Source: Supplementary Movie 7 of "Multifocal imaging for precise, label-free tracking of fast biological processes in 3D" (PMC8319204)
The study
The authors develop multifocal imaging, in which four focal planes are recorded at once on one camera, with software that works out an object's height (z) from how defocused it looks. They apply it to beads and to human and sea urchin sperm.

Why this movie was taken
To examine the fluid around a human sperm cell whose head is tethered to the cover glass. The medium contains 0.5 µm latex beads, which serve as flow tracers. Label-free dark-field imaging, ×20 objective with ×1.6 changer, recorded at 500 frames per second. The view is a 3D perspective: coloured spheres are tracked beads, one colour per trajectory; the bottom surface is a selected plane image from the recording, with the sperm in grey-white. The cyan patches and red vertical lines are not explained; the lines probably link each bead to its xy position on the bottom image. Colours are added, not fluorescence. The printed clock runs from 0.000 to 7.992 s. No scale bar; the paper gives the human sperm flagellum as about 50 µm long.

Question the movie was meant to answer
How do beads at different positions around a tethered sperm cell move in 3D over time?

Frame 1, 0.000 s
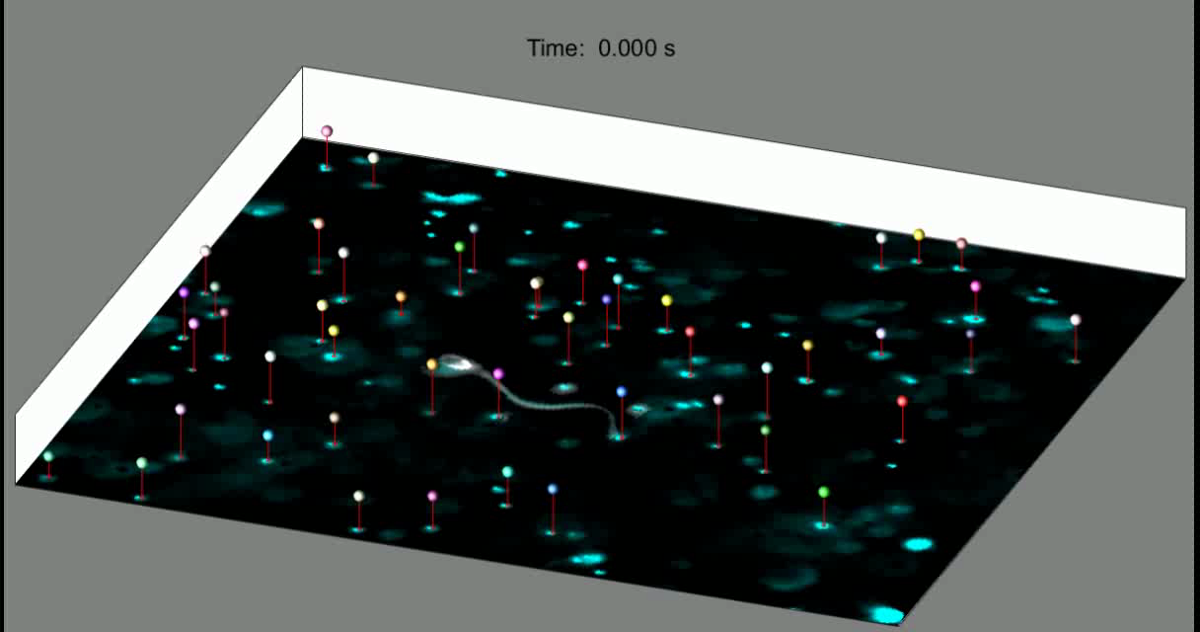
A single human sperm cell is held by its head on the glass, so its flagellum cannot carry it forward and instead works on the surrounding water. From other work, dynein motors along the axoneme use ATP to slide microtubule doublets, and restrained sliding becomes bends that travel from the head end toward the tip, about 20 times per second in tethered human sperm (PMC5680276). At this scale viscosity swamps inertia, so fluid moves only while something pushes it. A tethered sperm should therefore act as a small pump, its flow weakening with distance and near the glass, where fluid sticks. The latex beads report that flow, although half-micrometre beads also jitter by Brownian motion, so only directed or beat-linked movement can be credited to the cell.

Here the flagellum is caught in an S-shaped curve, with opposing bends and a sharp hook at its tip, as expected of a beat in progress, though one frame cannot prove movement. Tracked beads sit at various heights throughout the volume. Only the bead at the tip is really close to the cell in plan. The one that seems to overlie the head in this oblique view stands about 20 µm off its flank, and the one by the proximal flagellum roughly 10 µm off, taking the flagellum as 50 µm. Others far away can serve as a comparison. No trajectories exist yet, so the flow is still unknown.

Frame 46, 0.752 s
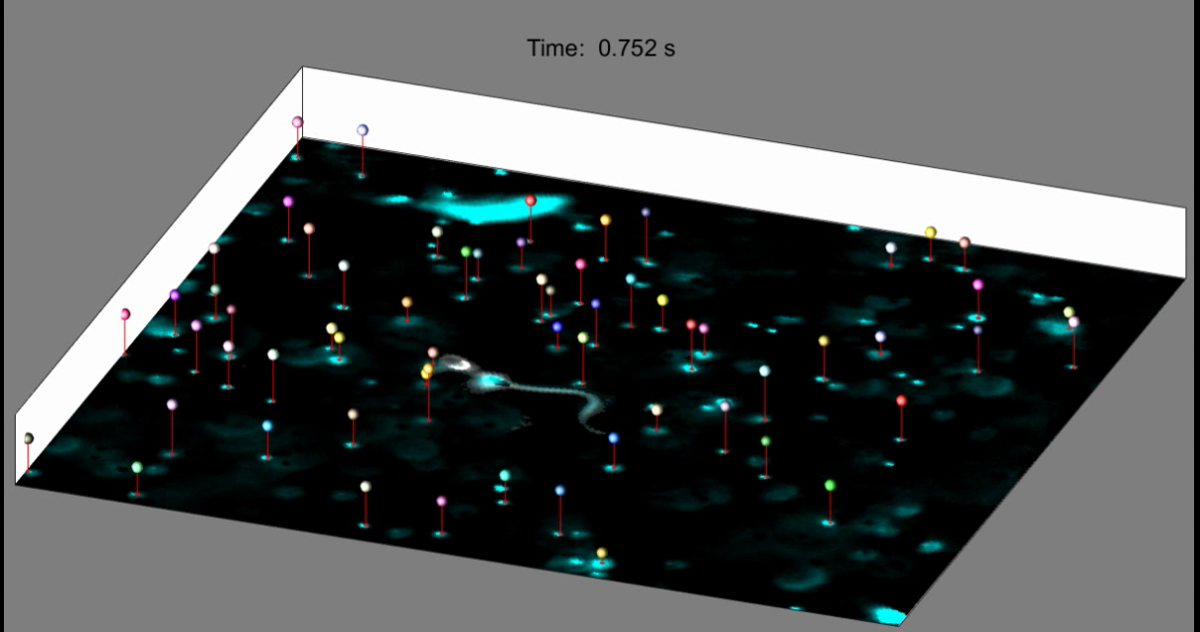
The tethered sperm is beating and pumps water from its head end toward its tip. The head stays anchored while bends sweep along the flagellum, each shape recurring roughly every 48 ms, or about 21 beats per second. The bead that began off the proximal flagellum loses its track, but a bright spot that is probably the same bead is swept beneath the distal shaft and picked up at the tip, covering about 15 µm in 0.2 s from 0.31 s before slowing beyond it. A bead ahead of the head meanwhile moves steadily but far more slowly toward it, and beads beyond the tip move farther away. The original tip bead is carried outward and sideways and loses height, so the flow there is three-dimensional.

This fits a tethered flagellum pushing fluid backward, which draws replacement water toward the head. Brownian motion should move such beads only about a micrometre per axis in this time, so the sustained displacements near the cell are unlikely to be jitter. Many distant beads hardly move, consistent with flow fading away from the cell, but one in a far corner drifts steadily outward, so background drift or another source also contributes.

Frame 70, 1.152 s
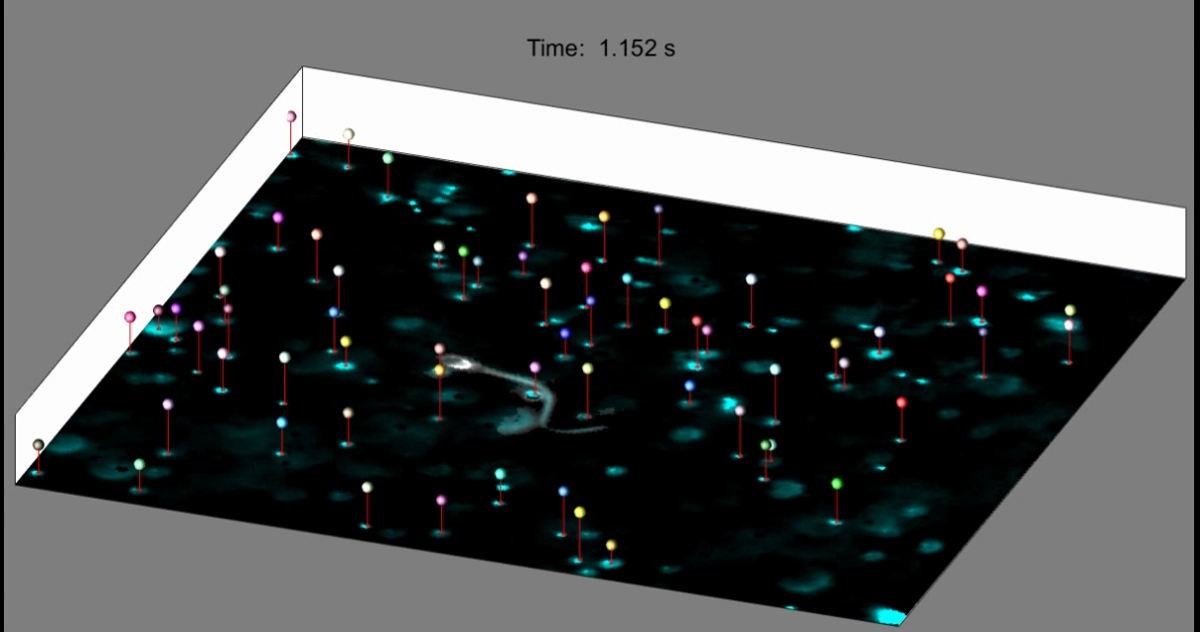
The flagellum is driving a regular beat, and water beside it is being swept tipward while more is drawn in from the side. A deep proximal bend, a broader S and a straighter shaft with a hooked tip follow one another and recur about every third sample, near 48 ms, so the cell beats about 21 times per second. The rhythm reaches points nearer the tip progressively later, so the bends travel from head to tip. Tethered human sperm in other work beat at about 20 per second (PMC5680276).

A bright spot beside the proximal flagellum slides steadily to about mid-flagellum in 0.4 s and is picked up as a tracked bead on the way. Because it changes position along the shaft, it is probably carried by the flow rather than stuck to the cell.

A high bead flanking the distal flagellum is drawn in to its line and about 10 µm tipward, in uneven, sometimes reversing steps. This suggests back-and-forth stirring with each beat, plus a smaller net flow per cycle, as expected when bend waves travel one way.

Several beads beyond the tip still move outward, supporting the pump reading.

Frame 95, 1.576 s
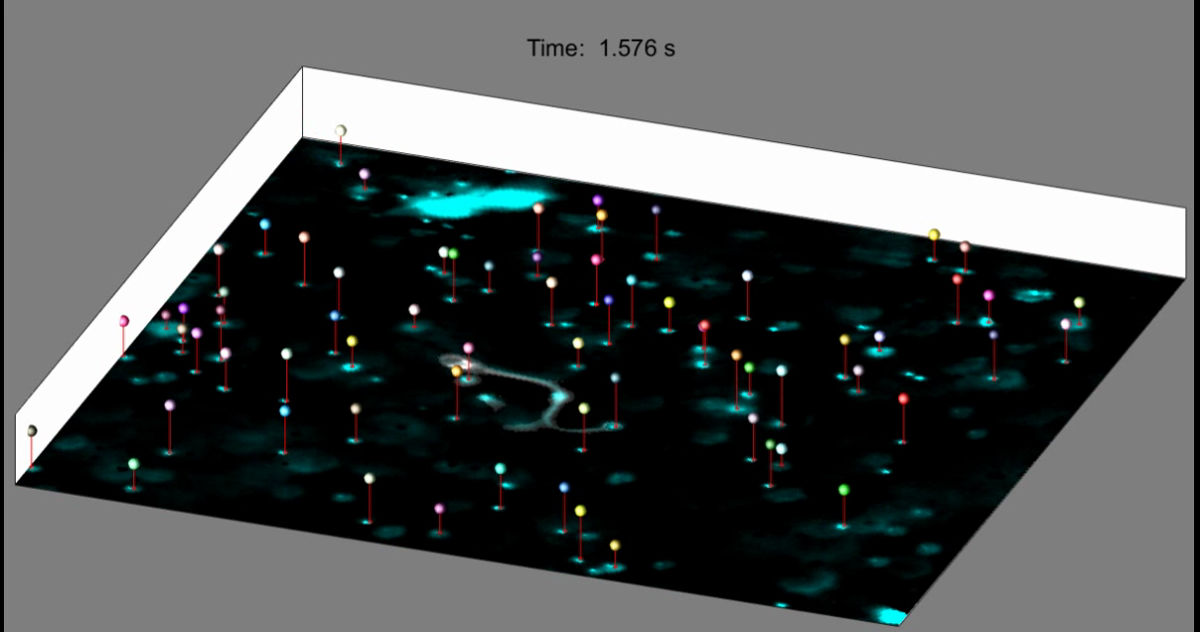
The beating flagellum now works as a conveyor, carrying fluid past the tethered head and along the shaft to the tip. A bead just ahead of the head passes beside or over it and reaches the neck, although its track is reassigned on the way. The bead at mid-flagellum, probably the same one through broken tracks, covers most of the remaining distance to the tip in about 0.2 s, roughly 75 µm/s, then slows sharply and reads higher. Fast transport beside the moving shaft and slow flow at its end suit a viscous fluid with almost no coasting.

The bead flanking the distal flagellum moves on across its line in plan view, now fairly steadily, so net sideways flow outweighs the back-and-forth stirring seen earlier. Beads beyond the tip still creep outward.

A large bright patch near the far edge flickers on and off many times, changing shape from one sample to the next. Static debris would not do this, so it may be an out-of-focus second beating cell, and the outward drift of nearby beads cannot safely be credited to this sperm.

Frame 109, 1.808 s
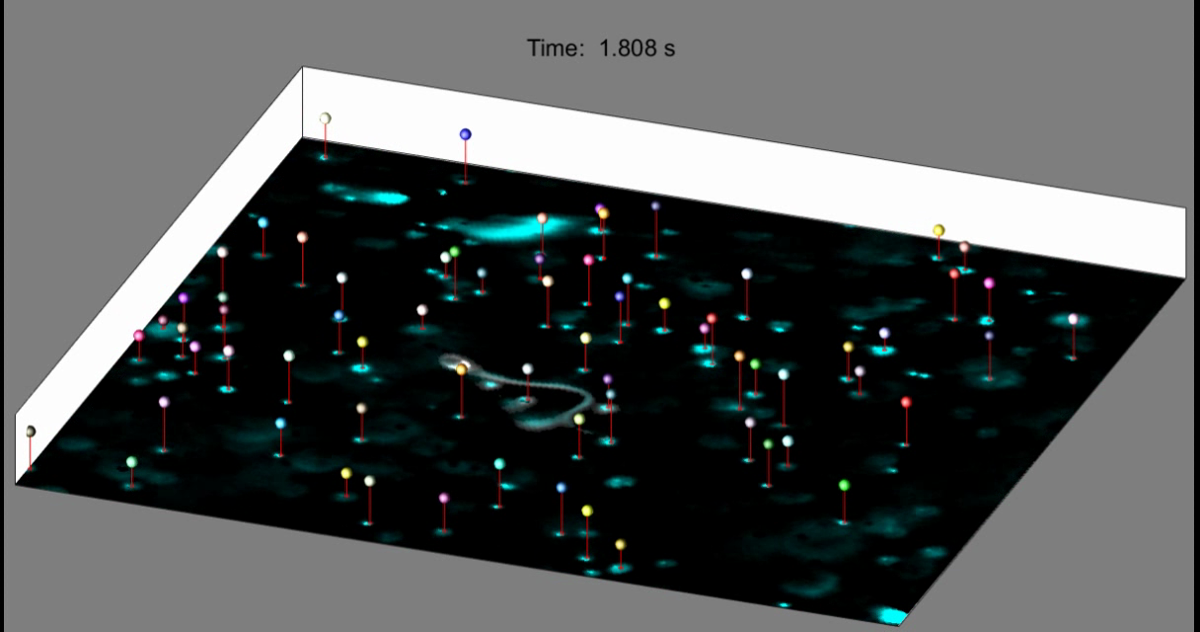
The beating flagellum keeps pulling water in past the head and driving it along the shaft, and a second bead now joins the stream. One bright spot trails near the neck while another, already beside the proximal shaft and now tracked, moves farther and steadily tipward. So the new track is probably a different bead, not a relabelling of the one that reached the neck. The leader's greater speed suggests stronger transport beside the shaft's larger sideways strokes than near the anchored head, although height could also matter.

Beads ahead of the head drift toward it, supplying the inflow. Two beads beside the distal flagellum instead shift sideways in the same direction, while most remote beads barely move.

The patch near the far edge resolves briefly into a thin, curved filament before brightening again, which favours a second beating sperm over debris. Its own pumping could explain the outward drift of the bead in that corner.

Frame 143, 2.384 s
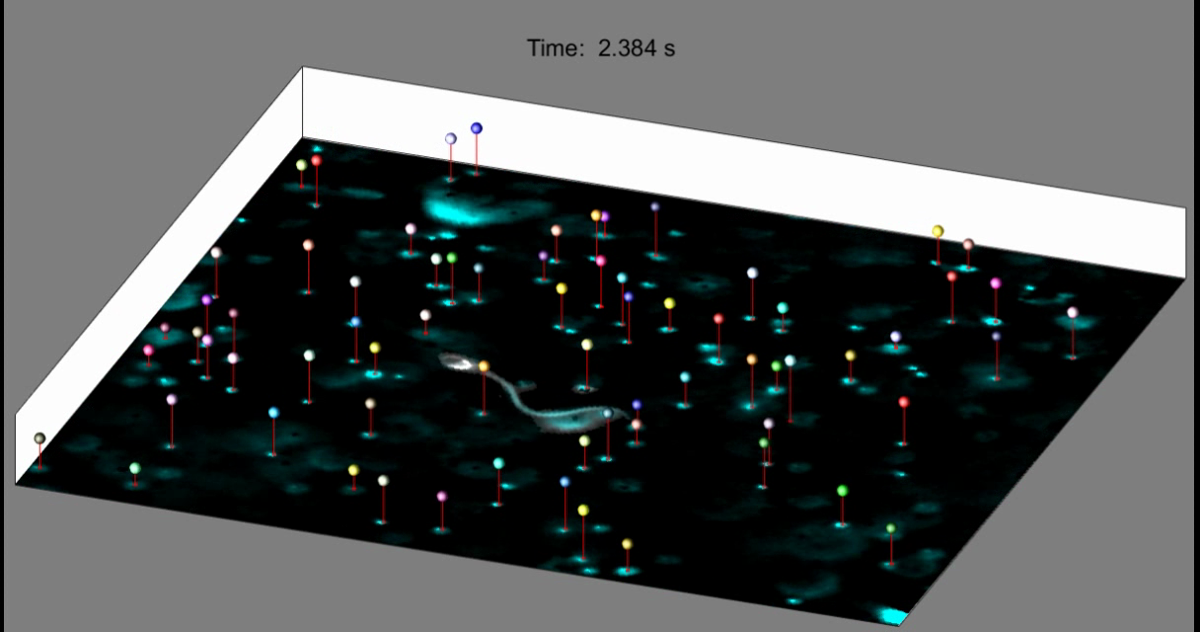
The beating flagellum delivers both streaming beads to its tip, and their pacing supports transport driven mainly by the moving shaft rather than by the anchored head. The trailing bead creeps past the neck until about 2.0 s, then speeds up, unevenly, along the distal half. The leader reaches the tip first and slows just beyond it, so the follower catches up and the two end almost together in plan view. Their tracks are broken, so their identities and any height effect are inferred.

A higher bead, some 15 µm out to the side of the proximal shaft, drifts the same way several times more slowly while edging toward the shaft, as expected if flow fades with distance. Beads ahead of the head keep moving in. The two flanking the distal flagellum continue sideways together, and one loses height.

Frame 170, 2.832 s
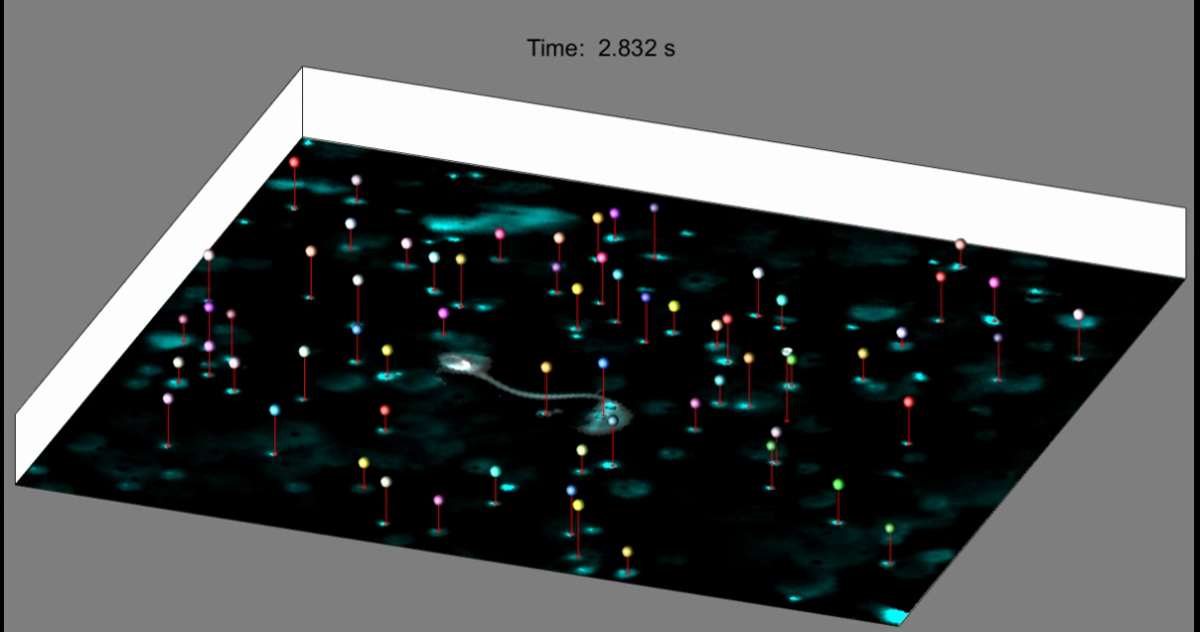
The beating flagellum draws water in sideways as well as from the head. The high bead off the proximal flank moves tipward by about a quarter of the head-to-tip distance, its steps uneven and its largest toward the end, as it reaches mid-shaft level. Its height hardly changes, but its sideways distance from the cell's axis falls by about half, so both its approach to the moving shaft and its position along it could set its speed. The last jump may also include one stroke's back-and-forth swing.

A spot beside the shaft gains a track, closes on the distal bend and loses it near the tip. The bead beyond it, probably one particle through colour changes, is pulled in to the tip too.

Of the two beads that met at the tip, one continues well outward while the other lags until its track ends, so they probably lie in different parts of the outflow.

The distal flagellum folds tightly at some moments and opens at others. This fits large tip bends within the same beat, with out-of-plane motion unresolved. The distant patch keeps flickering and changing shape, again fitting a second beating sperm.

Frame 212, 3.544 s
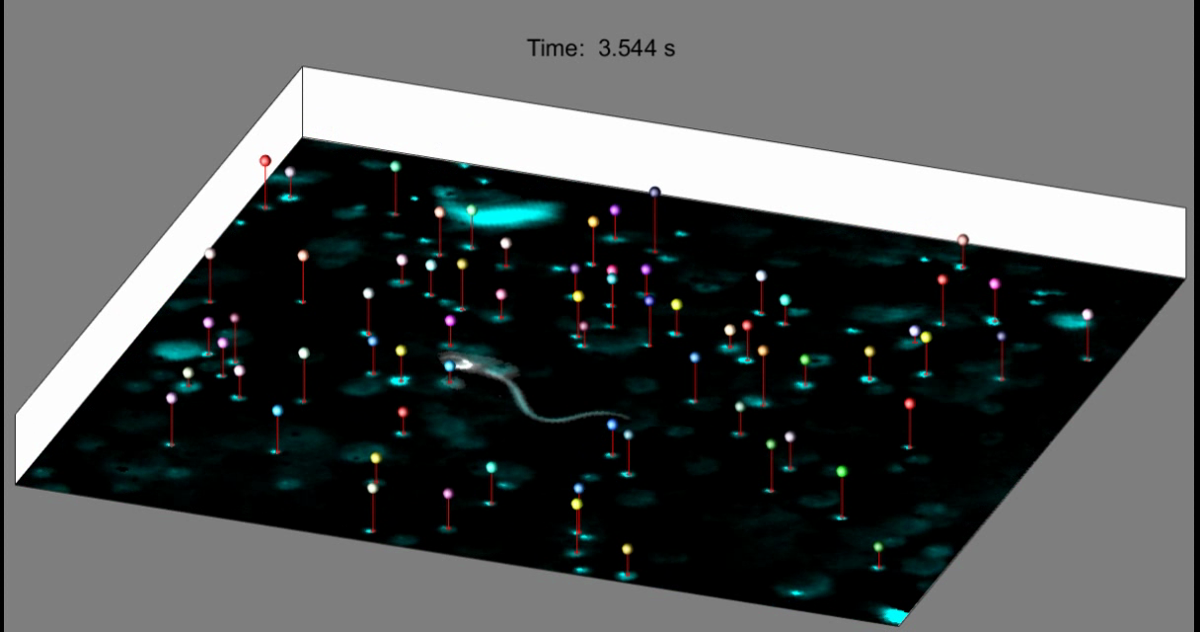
The flagellum still pumps water to its tip, where the stream spreads and weakens. The mid-shaft bead loses its track, but a bright spot at the distal bend and then a newly tracked bead near the tip probably show it being swept off the end within about 0.35 s. Another bead, probably the one that was at the tip, shoots outward and slows steadily with distance, as expected when thrust is local and viscosity spreads its momentum. A neighbour instead crosses the tip's line sideways and loses height, so part of the flow there turns toward the glass.

Beads ahead of the head keep drifting in, and one is newly tracked beside it. The flagellum alternates between a sharply folded and a broader S shape, so the beat remains regular.

Near the far patch, which flickers between arc and bright band, a bead moves steadily outward, strengthening the case for a second sperm pumping.

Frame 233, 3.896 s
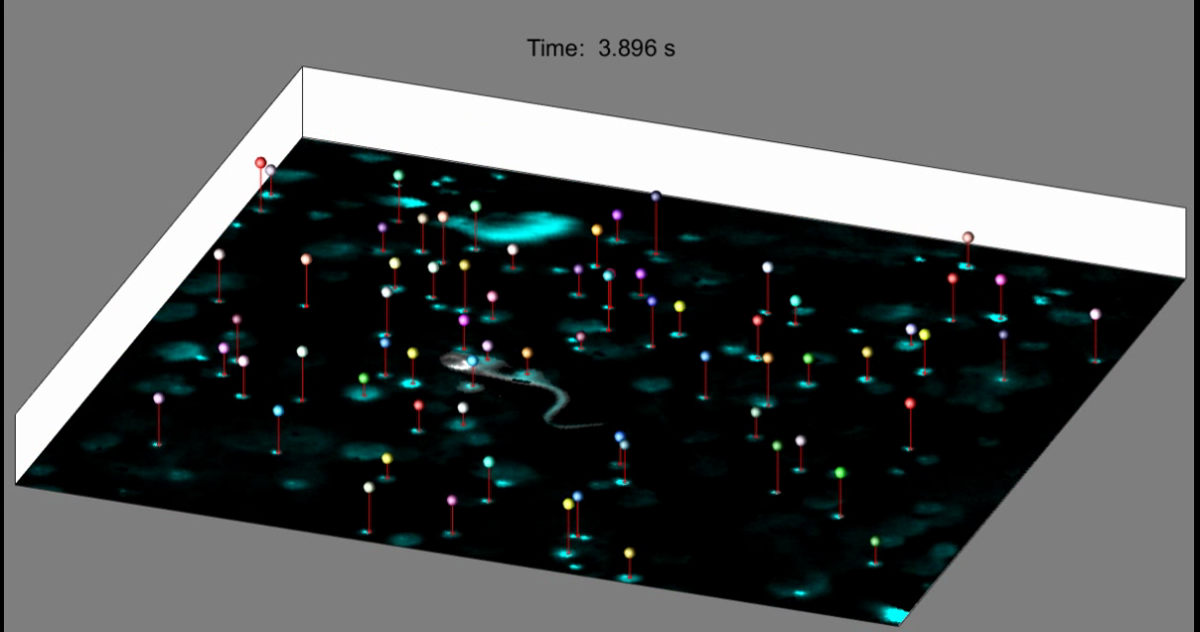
The beating flagellum keeps renewing the stream past the anchored head. The bead beside the head advances steadily to the neck, and a blurred spot farther along the proximal shaft becomes a tracked bead and also creeps tipward. Both are much slower than earlier beads in the distal stream, supporting weak transport near the anchor. Several beads ahead of the head and to its sides move in together, so the shaft is fed from a broad region.

Beyond the tip, the nearer beads still inch outward while those farther off hardly move, as expected of a viscous outflow that spreads and fades. A bead off to one side drifts slowly headward instead. It may be in a return flow closing the circuit, but the probable second sperm, whose arc dims and brightens again, could also drive it.

The flagellum still switches between its open S and deep bend, with no sign of the beat failing.

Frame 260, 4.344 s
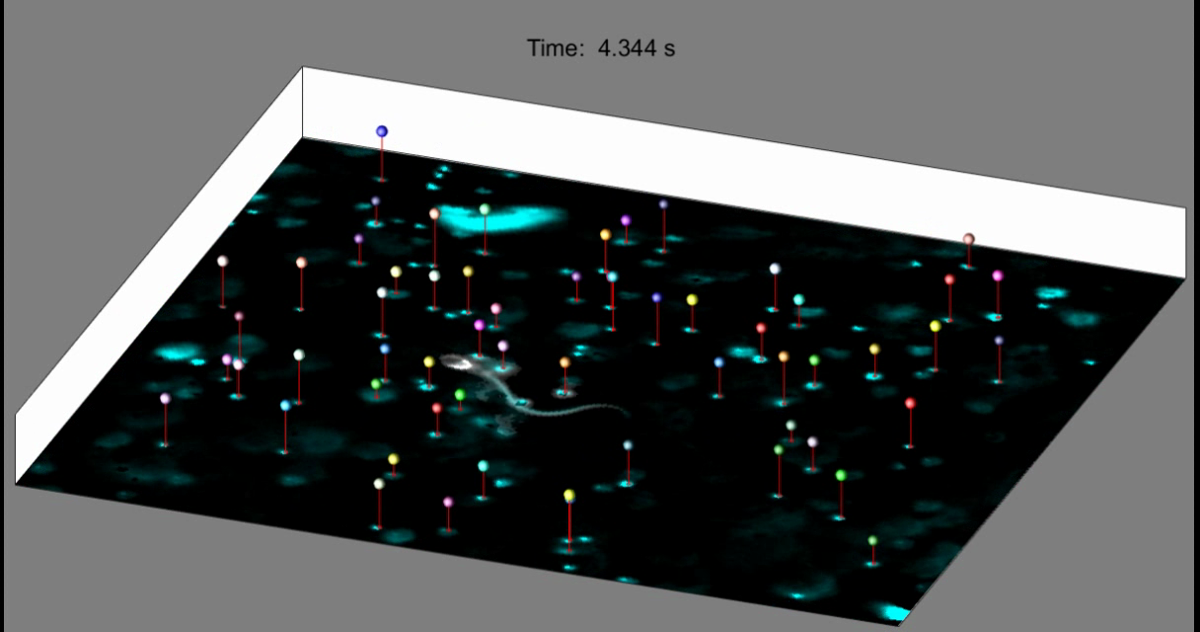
The tethered sperm still feeds its stream, and the lane beside the shaft moves fluid faster than the fringes. The bead beside the proximal flagellum glides tipward in fairly even steps to the level of mid-shaft, at a little under 20 µm/s and a few micrometres off to one side. The bead at the neck also advances until its track ends, and a bright spot on the mid-shaft bend is probably the same particle carried on. Beads ahead of the head and on both its flanks follow more slowly, so inflow remains broad.

Beyond the tip, several nearer beads move outward while distant ones hardly shift. Beads far to the sides show no consistent headward drift, so a return flow closing the circuit is not detected here; it may be spread too thinly to rise above Brownian jitter.

The flagellum repeats its folded and hooked shapes, then shows a more extended S, another phase of the same beat. Near the far patch, which flickers, a bead drifts steadily away, consistent with the second sperm's own pumping.

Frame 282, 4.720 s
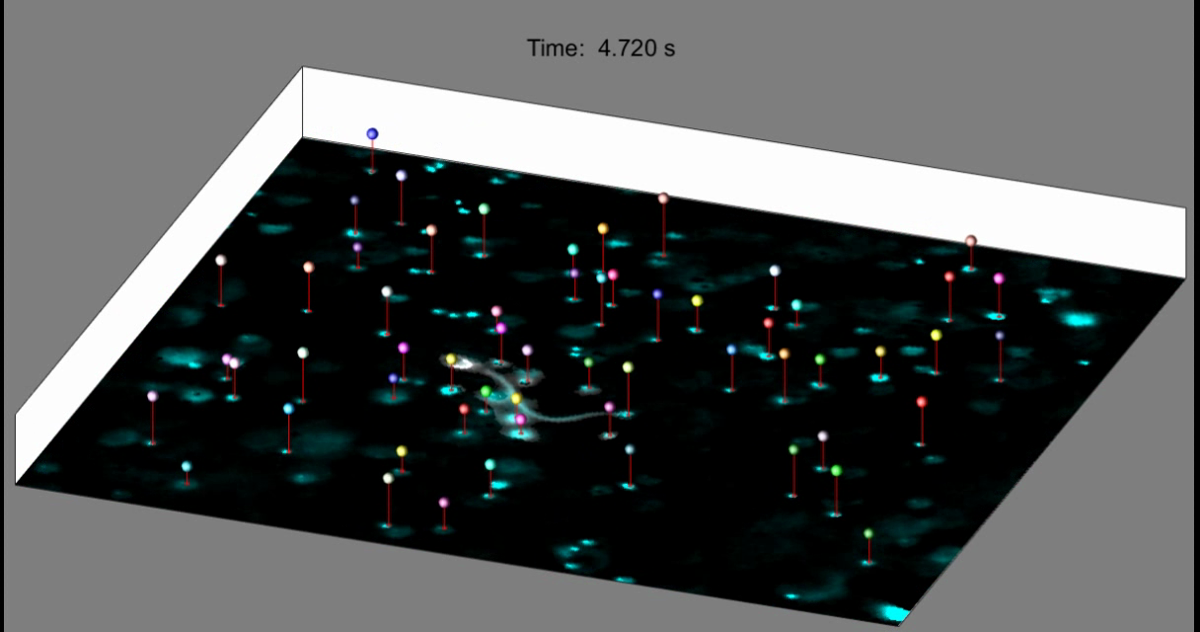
The flagellum again delivers two beads to its tip, and the pair shows how sharply transport falls off away from the shaft. The spot at the mid-shaft bend rides close beside the flagellum at almost twice the speed of the bead off to one side, roughly 70 µm/s. It catches up near the tip by about 4.53 s, and two newly tracked beads there, probably the same pair, then only creep onward. This repeated sudden slowing is expected where the moving shaft ends.

The same gradient appears near the anchored head. A bead near the neck glides tipward past a neighbour farther from the shaft, which barely moves, while a bead from ahead of the head comes alongside it. Several beads beside the proximal flagellum also creep tipward, so the stream is being refilled.

Most beads beyond the tip still move slowly outward. The flagellum keeps running through its straight-and-hooked, S-shaped and deeply bent forms, so the beat continues. The far patch flashes several times at changing tilts, and nearby beads drift outward, again fitting a second beating sperm.

